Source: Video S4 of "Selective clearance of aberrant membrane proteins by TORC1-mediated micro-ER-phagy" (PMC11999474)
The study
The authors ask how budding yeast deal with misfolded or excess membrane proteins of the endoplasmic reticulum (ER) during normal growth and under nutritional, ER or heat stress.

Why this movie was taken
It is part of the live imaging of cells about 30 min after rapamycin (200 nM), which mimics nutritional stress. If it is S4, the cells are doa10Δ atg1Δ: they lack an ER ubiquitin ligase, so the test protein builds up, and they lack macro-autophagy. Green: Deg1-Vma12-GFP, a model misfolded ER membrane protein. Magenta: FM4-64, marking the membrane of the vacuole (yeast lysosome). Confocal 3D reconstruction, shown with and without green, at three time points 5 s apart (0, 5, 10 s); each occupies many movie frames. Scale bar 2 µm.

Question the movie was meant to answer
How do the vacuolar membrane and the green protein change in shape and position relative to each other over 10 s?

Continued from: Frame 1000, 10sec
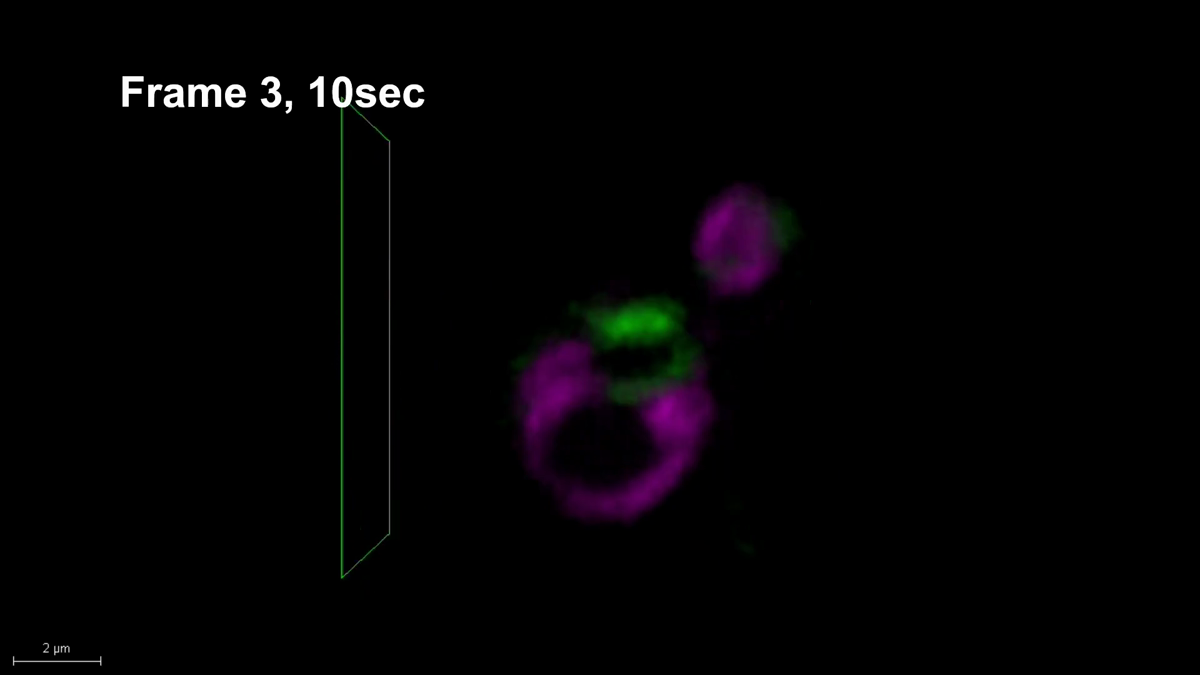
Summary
The vacuole degrades cell material, and in other work its membrane folds around ER and takes it in without the core autophagy machinery (PMC4163648). Rapamycin favours such uptake by inhibiting TORC1. If these are doa10Δ atg1Δ cells, Deg1-Vma12-GFP accumulates and macro-autophagy cannot remove it.

At 0 s, Deg1-Vma12-GFP formed a ring about 2.5 µm across, probably nuclear envelope, with a thick cap away from the vacuole. The vacuole cradled it in a dent between two FM4-64-rich shoulders, joined by a thinner FM4-64 band beneath the ER. At 5 s the arrangement was much the same, with a slightly flatter lumen, a thicker bud-facing ring wall and GFP brighter almost everywhere; apparent detachment of the inner GFP depended on viewing angle. At 10 s, seen from the same angle, the ring kept its outer size and interior height, but its wall beside one shoulder faded, its bud-facing wall thinned, the bright shoulders stood further apart and the lumen was rounder. A focus shift could contribute. Throughout, FM4-64 lay over part of the ER but not its brightest part, so it is real membrane, possibly a vacuolar lip. No pinching-off or GFP body free in the lumen was visible.

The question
The movie answers partly. Matched views show the vacuolar membrane and Deg1-Vma12-GFP staying closely apposed for 10 s while changing shape by a few tenths of a micrometre. The GFP-hidden views show a concave vacuolar face, closed by a band at all three times, with faint FM4-64 partly over the ER. This fits a vacuole cupping ER, as early micro-ER-phagy would require, but equally a soft vacuole pressed against the nucleus. Closure, scission and entry into the lumen are not shown. In the same laboratory's protocol, uptake events averaged 0.82 µm and 7 to 13 s, and two-colour stacks used 0.5 µm steps and took about 5 s (PMC12365329). If this movie used those settings, it could miss or only catch part of an event.

Another movie of the paper appears to follow this same cell through 20 time points, and no GFP is visible in its large vacuole; in a third movie, GFP fills the lumen of a different cell. The strain or treatment here could therefore be a comparison case. Without a label, nuclear marker or known control, a firm choice is not possible.

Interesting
1. Deg1-Vma12-GFP is concentrated in a cap on the envelope side away from the vacuole, about 2.5 to 3.5 times brighter than the vacuole-facing arc at all three times. It could be stacked ER or a quality-control domain, kept away from the contact. The asymmetry is clear; its cause is a guess. Test with a second, well-folded ER marker and electron tomography.

2. FM4-64 is thickest at the shoulders flanking the ER. This could mark folded membrane, a specialised lipid domain or small vacuoles docked there. Confidence is moderate, since blur thickens oblique membrane. Test with Vph1 and a vacuolar domain marker at super-resolution, and in nvj1Δ cells lacking the nucleus-vacuole tether. Uptake of nucleus at this junction is reported to need the core autophagy machinery (PMC7352367), so in atg1Δ cells it should be impaired, unlike micro-ER-phagy.

3. The smaller vacuole, probably in a bud, has a faint FM4-64 tail toward the large one at 0 and 5 s that drops about fivefold by 10 s at the same angle, and faint GFP at its far side. An inheritance strand may have retracted while misfolded protein enters the bud with ER. Confidence is low, as focus could hide the tail. Test with a cell-wall stain, faster imaging and vac17Δ cells, which are defective in vacuole inheritance.

